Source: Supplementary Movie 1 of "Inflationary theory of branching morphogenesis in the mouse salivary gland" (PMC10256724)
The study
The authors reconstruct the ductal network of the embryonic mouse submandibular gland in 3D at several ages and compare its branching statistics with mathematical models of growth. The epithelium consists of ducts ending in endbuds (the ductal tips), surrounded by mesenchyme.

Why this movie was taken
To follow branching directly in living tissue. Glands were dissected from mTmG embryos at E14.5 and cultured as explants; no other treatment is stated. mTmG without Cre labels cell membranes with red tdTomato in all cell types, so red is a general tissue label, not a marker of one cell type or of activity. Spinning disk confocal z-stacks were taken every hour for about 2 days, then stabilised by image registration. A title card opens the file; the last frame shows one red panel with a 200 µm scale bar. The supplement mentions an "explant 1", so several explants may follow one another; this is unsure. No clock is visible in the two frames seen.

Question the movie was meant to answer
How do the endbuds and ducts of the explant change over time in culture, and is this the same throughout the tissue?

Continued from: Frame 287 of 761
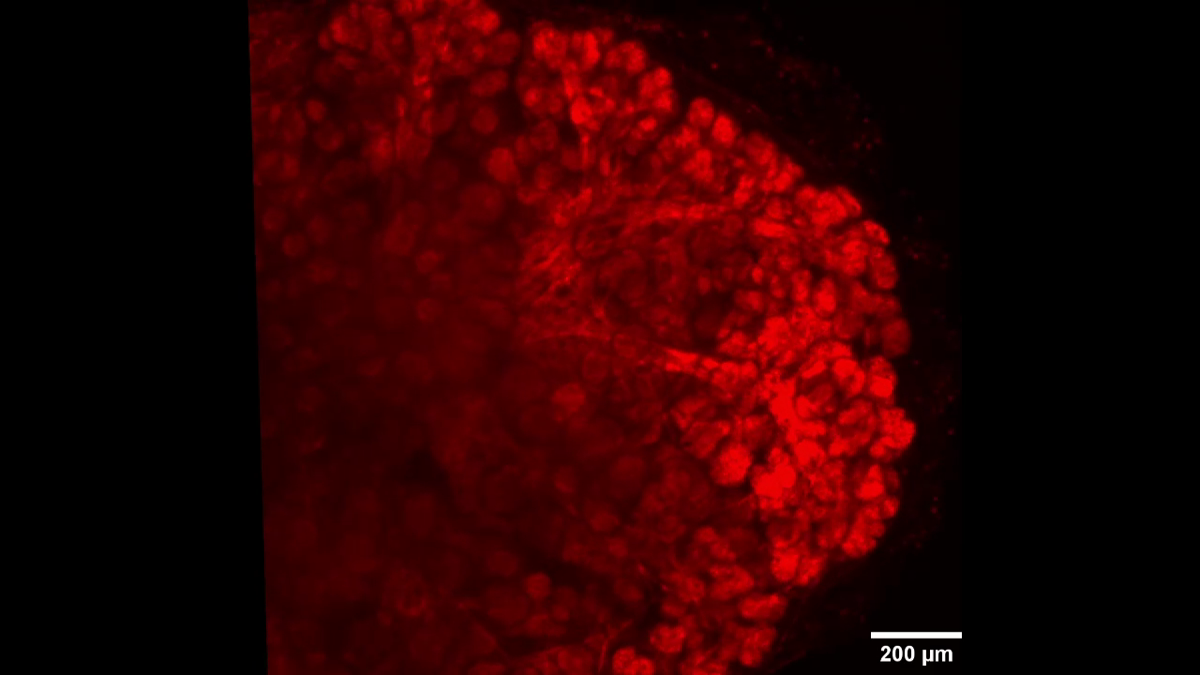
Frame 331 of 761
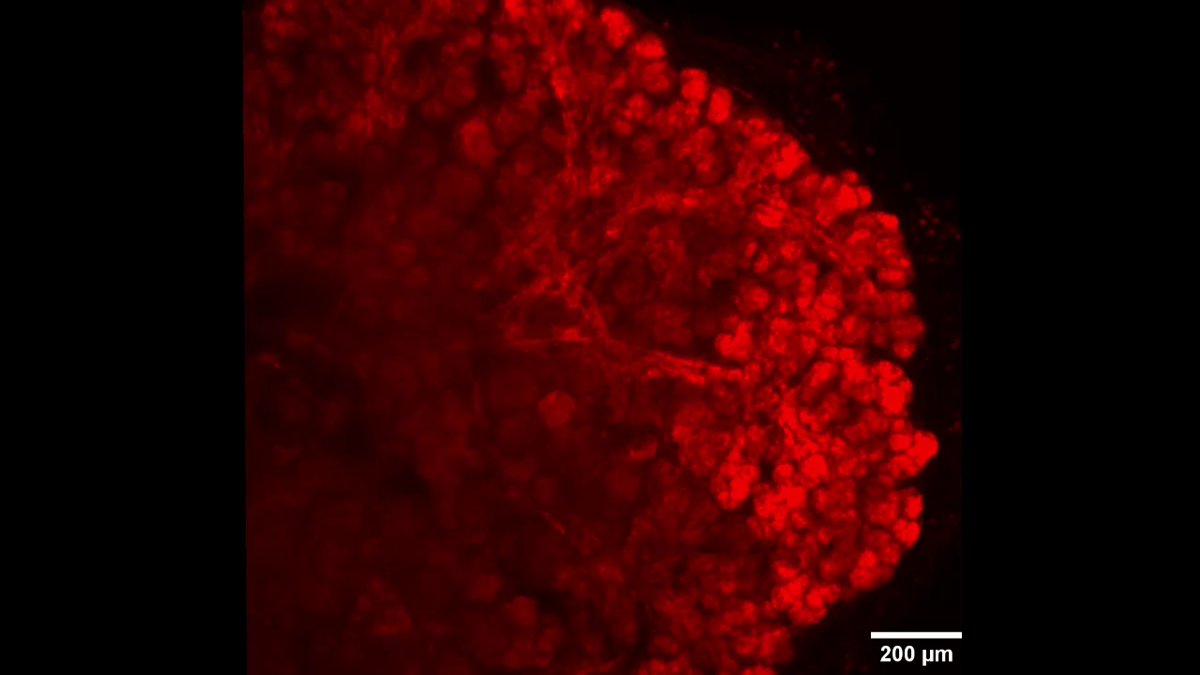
The gland's branching is now visibly uneven from bud to bud, even along the margin. In the most crowded lobule, the outermost bud cluster pushes out roughly 50 µm and breaks into smaller lobes, while the recess between it and the next cluster deepens. Buds on the lobule's inward side also turn from smooth to knobbly, so my earlier idea that branching favours the free margin was too simple. By contrast, two neighbouring upper-margin buds move outward but stay rounded. Two deeper buds that can be followed also stay single, which is better evidence for a pause than the dim interior, though they could split later.

The ducts are becoming clearer: the straight cord shows two parallel bright edges, as a tube with epithelial walls would, and the lobule's bright core resolves into thinner strands. Stalks are probably narrowing and lengthening as buds spread, although a small shift in focal depth could also reveal them. A lumen is not yet proven.

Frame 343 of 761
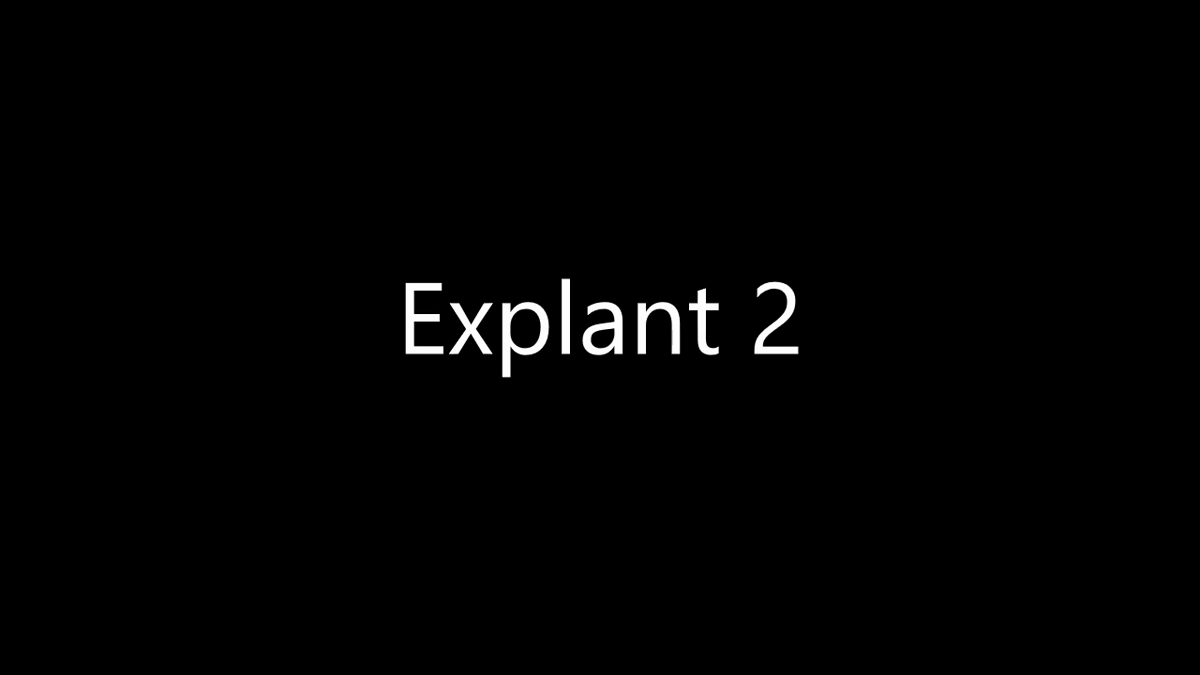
The first gland's record has ended and a second gland is about to be shown, so no bud or duct behaviour can be read from this interval. The "Explant 2" card settles that separate explants follow one another, so my early suggestion of a single gland was wrong.

The first gland was last seen with marginal clusters still lobed and advancing, with no sign that branching had reached an end. Its rounded, unsplit buds are therefore only paused as far as we can tell: the record stopped before they could show whether they would cleft later. The gland changed in 37 distinct steps, one about every four frames, so at one stack per hour it was shown for roughly a day and a half. The outer buds' earlier advance of about 105 µm then took some 17 hours, or roughly 6 µm per hour, part of it probably flattening; the larger 150 µm figure also included the converging tracts shifting away from them.

The second gland can now test whether uneven splitting recurs. If neighbouring buds again differ, damage peculiar to the first explant becomes a less likely cause.

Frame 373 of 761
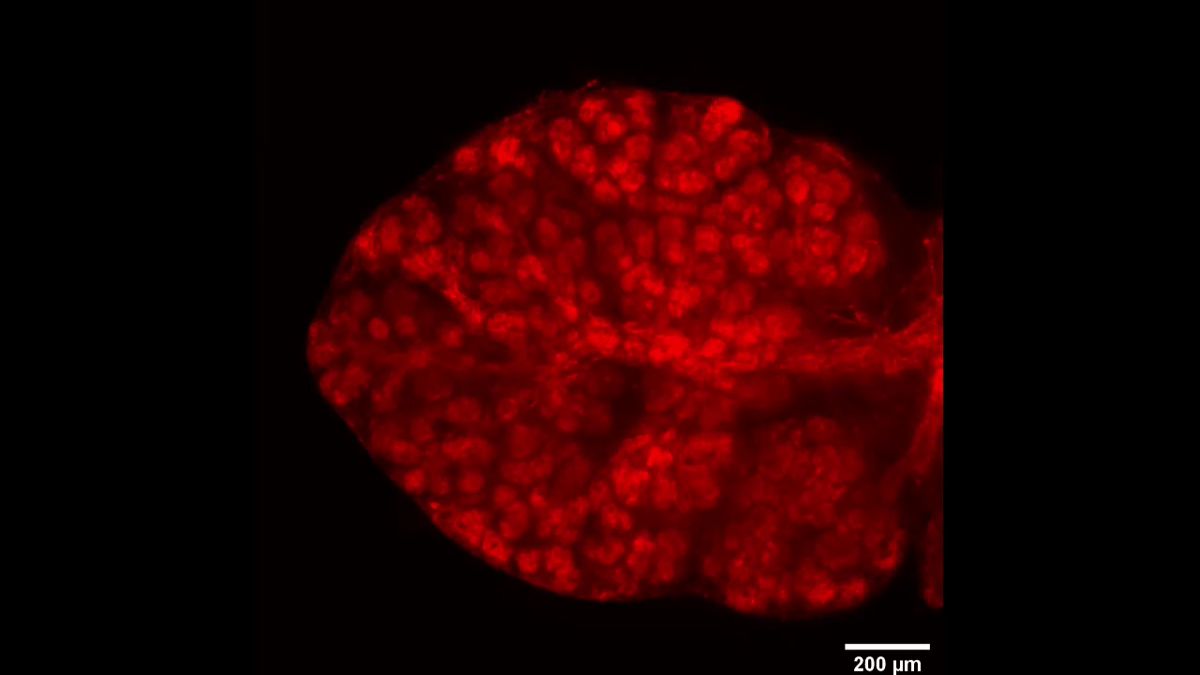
The second gland starts from an even more extensively branched tree, with well over a hundred bud profiles, mostly about 50–80 µm across, against roughly 70–120 µm in the first gland's opening view. More rounds of splitting could explain the smaller buds, but a difference in focal plane or culture hour could too, so this is a baseline and not growth.

The architecture of the tree is easier to read here. A fibrous tract enters from tissue at one end and runs into the gland's middle, probably the main ductal stalk with its connective sheath; from other work, nerves and vessels travel there too. In the upper half, a straight cord lies between rows of buds, and a thin stalk leads to one rounded bud, as expected of side ducts carrying endbuds. Buds group into lobules separated by darker, probably mesenchymal gaps.

Single rounded buds sit beside lobed ones both at the margin and inside, so buds again appear to be out of step, though overlap can mimic lobing.

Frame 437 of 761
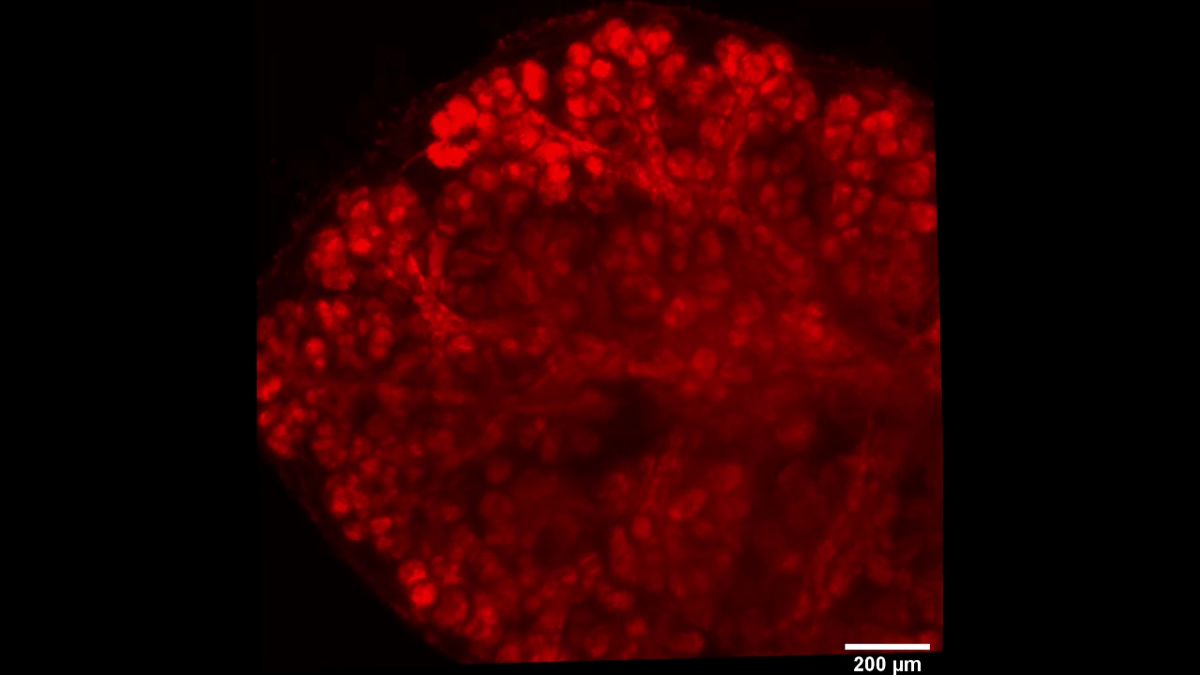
The second gland is expanding outward and branching mainly at its margin, repeating the first gland's pattern. The upper margin moves steadily away from the main stalk by roughly 180–225 µm in about 15 hours, and the far tip and lower edge grow out of the imaged field. Interior buds also move apart, by about 15–25%, so the whole explant spreads and flattening probably contributes. One upper-margin bud, however, first enlarges from roughly 60–70 to 100 µm and only later becomes notched, with another lobe beside it, as expected when proliferation supplies epithelium before a cleft partitions it.

As the upper lobules fan out and the recesses between them widen, narrow strands become clear beneath their buds and converge inward, probably ducts lengthening as the tips advance. A faint rim now lies well outside some buds, suggesting that mesenchyme or capsule spreads ahead of the epithelium.

Several interior buds still look single and rounded. Marginal bias is therefore less likely to be peculiar to one explant, but interior dimming, perhaps from depth, still prevents calling those buds arrested.

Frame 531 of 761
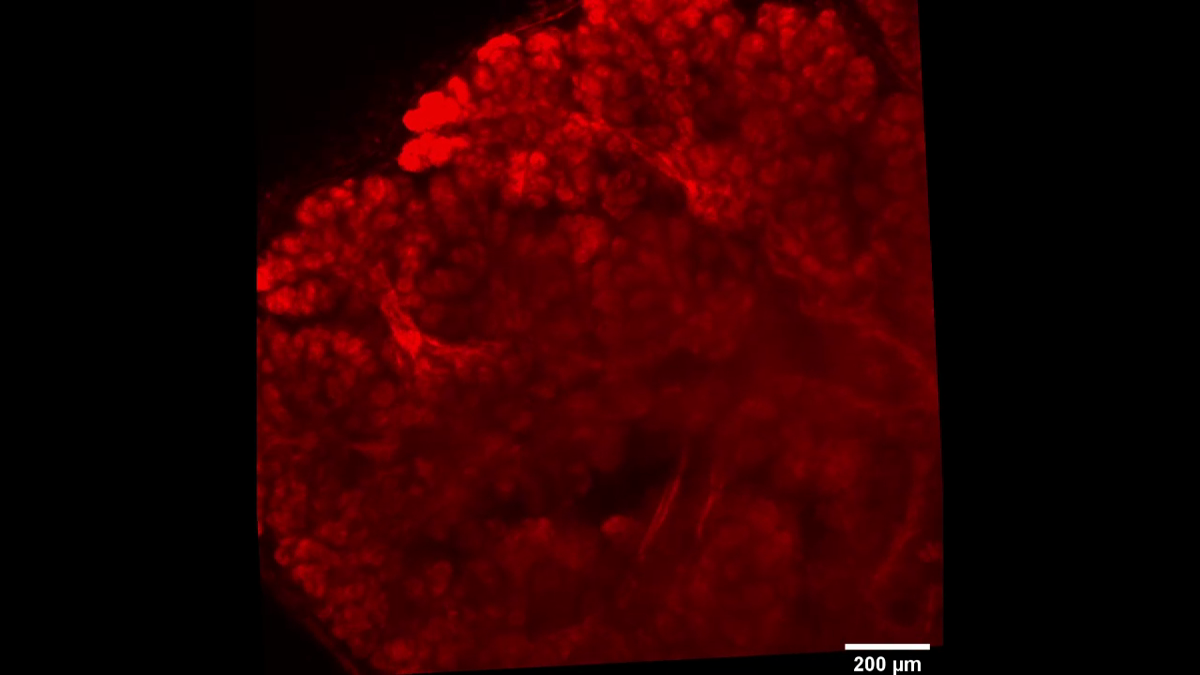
The second gland keeps branching as it spreads, and its lobules are now filling with smaller, more numerous buds. In the upper-left marginal lobule, rounded buds roughly 70 µm across become notched and then resolve into closely packed lobes nearer 50 µm, while the lobule advances about 100 µm to the edge of the imaged field. Clefting therefore probably outpaces the enlargement of individual buds. Buds on the inward side of the neighbouring lobule also become knobbly, so the marginal bias I described is not exclusive.

The recesses that were widening earlier now narrow or close as adjacent fans meet, so crowding is increasing even at the margin. Beneath the buds, converging strands gather into a compact trunk, probably ducts with their connective sheath. The brightest marginal pair also continues to cleft: the already notched upper bud gains a small rounded lobe on its far shoulder, and the lower one lengthens and becomes two-lobed. Near-saturated signal there could hide shallower clefts.

The central stalk and most interior buds fade gradually; greater thickness or a focal shift could explain this, so interior arrest remains unproven.

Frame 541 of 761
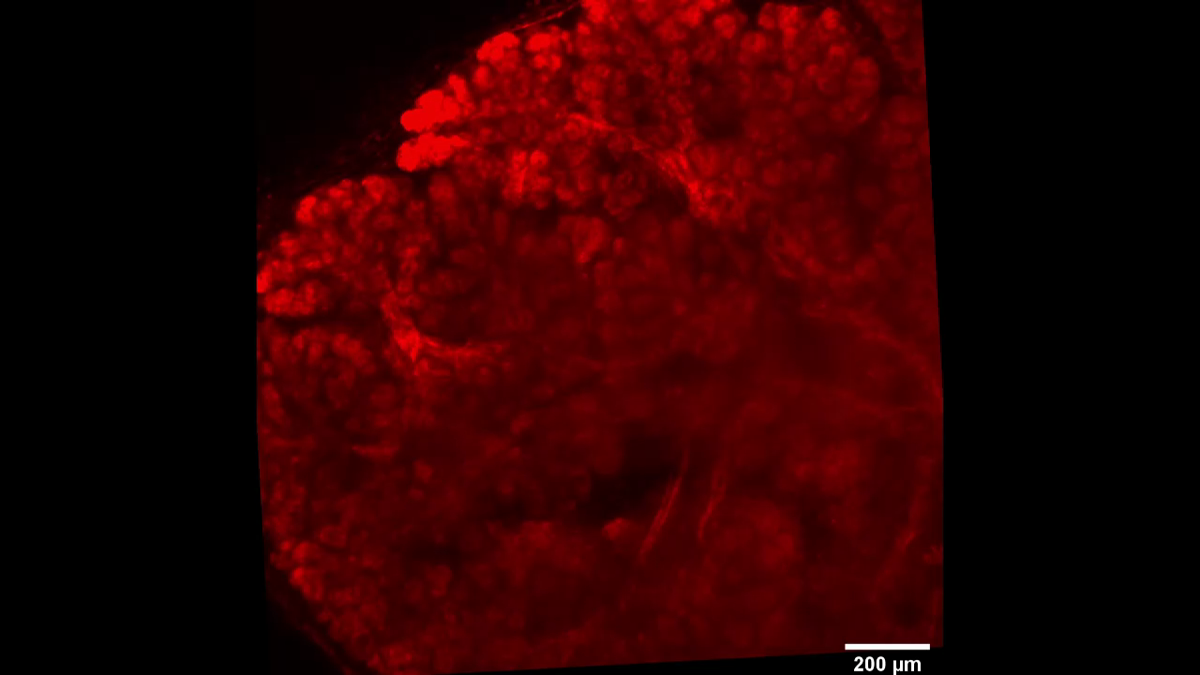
The second gland makes only a small advance, and no bud clearly completes a new split, over what is probably a single hourly step of culture. Its marginal buds move by no more than a few micrometres, compatible with the average pace of the previous stretch, about 4–5 µm per hour, so growth has not obviously stopped. The upper bud of the bright marginal pair shows a more distinct notch between its lobes, which supports active clefting. A fainter notch was already there a few hours earlier, so this is a cleft in progress rather than a new one, and part of the sharpening may come from near-saturated signal.

The lobules otherwise keep their arrangement: packed small buds surround converging strands, and the trunks, probably ducts with connective sheath, remain in place. That stability fits clefts deepening over many hours while the ductal framework behind them persists. The interior buds show no resolvable splitting, but one hour in dim tissue cannot distinguish a pause from arrest.

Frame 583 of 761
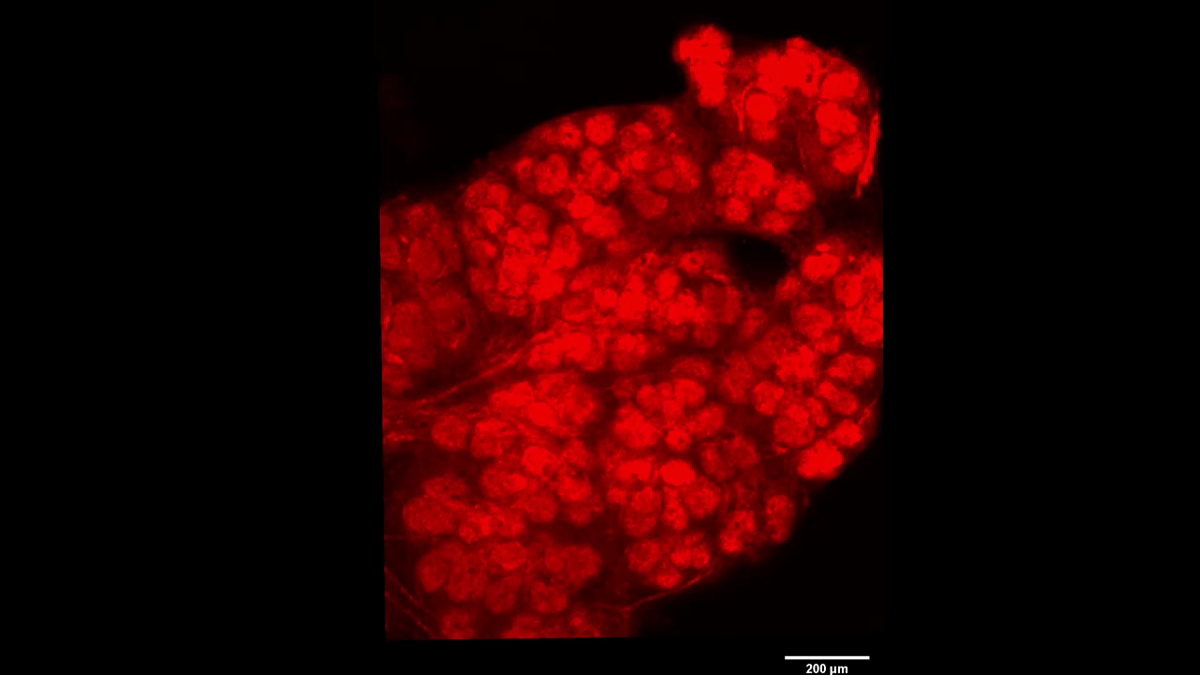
The third gland now comes into view as a well-branched tree, so this is a fresh baseline and not growth; the second gland was last seen still spreading, with the fate of its interior buds unresolved. The new gland shows roughly a hundred or more bud profiles, mostly about 60–100 µm across, grouped into lobules around fibrous strands that converge at one edge, probably the main ductal stalk with its connective sheath.

Single rounded buds again sit beside notched or multilobed ones, both at the margin and inside, so clefting is probably out of step from the start in this gland too. A few buds contain small dark central spots, perhaps early lumens, but dying cells or gaps could look the same. One cluster protrudes beyond the smooth rim, perhaps where the capsule was opened during dissection.

Interior buds are bright and well outlined here, making this gland a better test of whether they split or pause, provided they stay in focus.

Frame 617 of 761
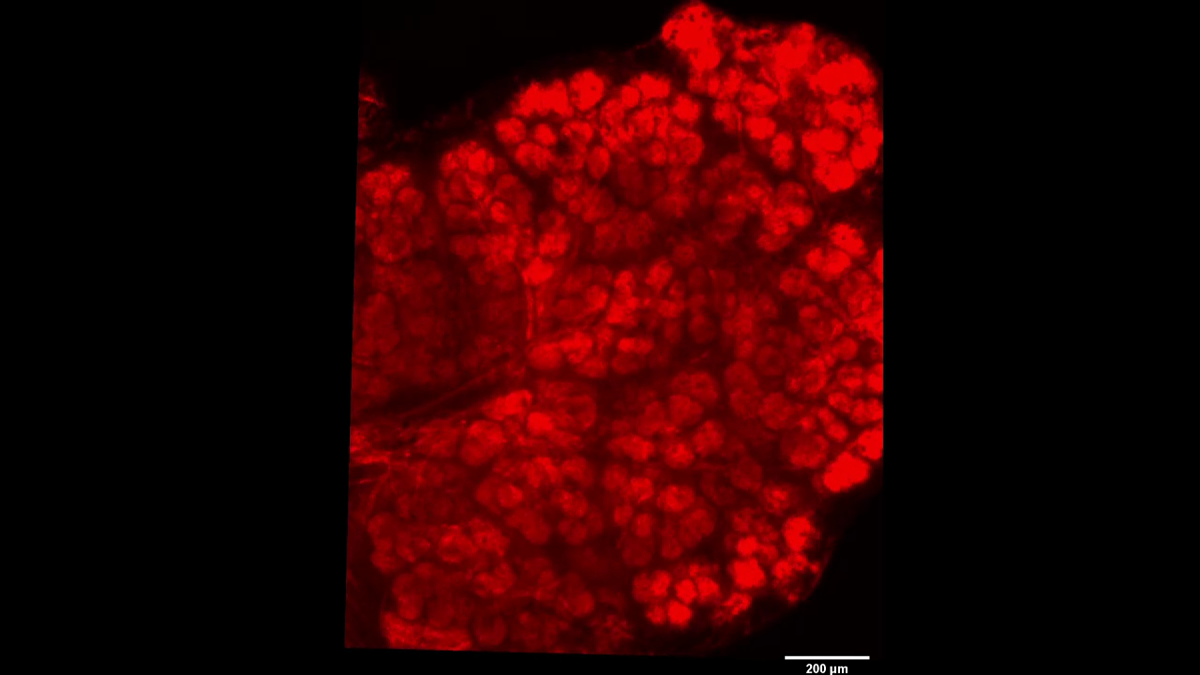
The third gland is also spreading outward and branching unevenly, so this pattern has now recurred in three explants. Its upper-margin buds advance steadily by roughly 80–90 µm and the lower lobule moves a similar distance the opposite way, so flattening probably contributes. Branching is clearest at the lower margin, where a few plump buds resolve into a cluster of smaller lobes; at the upper margin one rounded bud enlarges and becomes only slightly notched.

As the upper lobule moves away from the main stalk, a straight cord with two parallel edges emerges between them, about 150 µm long at the end. It is probably a duct lengthening or being pulled taut as its buds advance, though clearing of overlying tissue could also expose it. The dark gap between two lobules closes about midway, as neighbouring buds and mesenchyme spread into it.

Interior buds dim while the margin stays bright, probably through thickness or focus. Some still look single, but the cleaner test of arrest I hoped for is weakening.

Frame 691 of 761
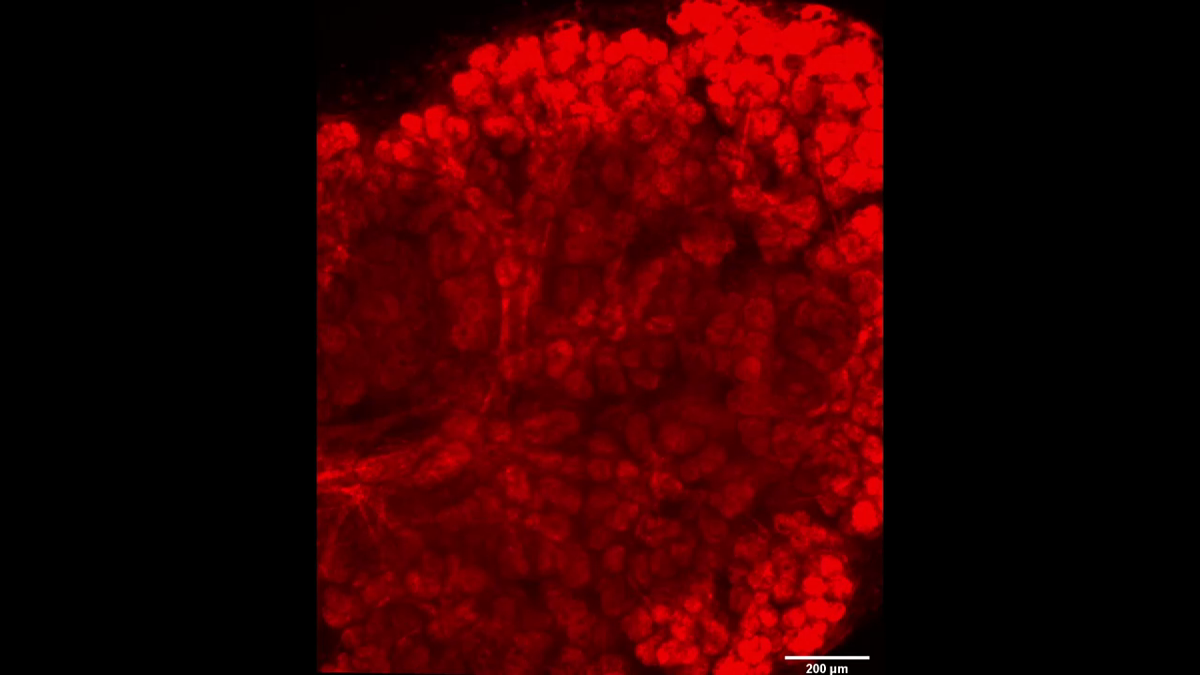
The third gland keeps spreading, and its branched ductal framework is being exposed as lobules pull apart. The two upper lobules advance steadily by roughly 120 µm while the main stalk shifts the opposite way, and interior buds spread by about 12%, much as the marginal ones do. In the upper-left lobule a compact cluster opens into a fan of small buds, many near 50 µm, above strands converging inward. The lower marginal lobule likewise fills with more, smaller buds, so clefting probably still outpaces enlargement there.

Between the main stalk and the upper lobules, the cord I read as one duct blurs midway, then reappears as a fork with arms leading toward each lobule. Its bright edges, about 25 µm apart before, end nearly 50 µm apart, though the blur makes it unsure that they are the same two edges. They could be walls of a widening duct or two neighbouring ducts, so a lumen remains unproven. Tension from diverging lobules, duct growth and thinning of overlying buds could all contribute.

Interior buds dim further, and several outlines still look single and rounded, without obvious clefts. One elongated interior profile does resolve into two rounded buds, either a split or an overlapping pair drifting apart, so the interior may not be wholly inactive. The margin bias now recurs in three glands, but depth and poor contrast still prevent calling interior buds arrested.

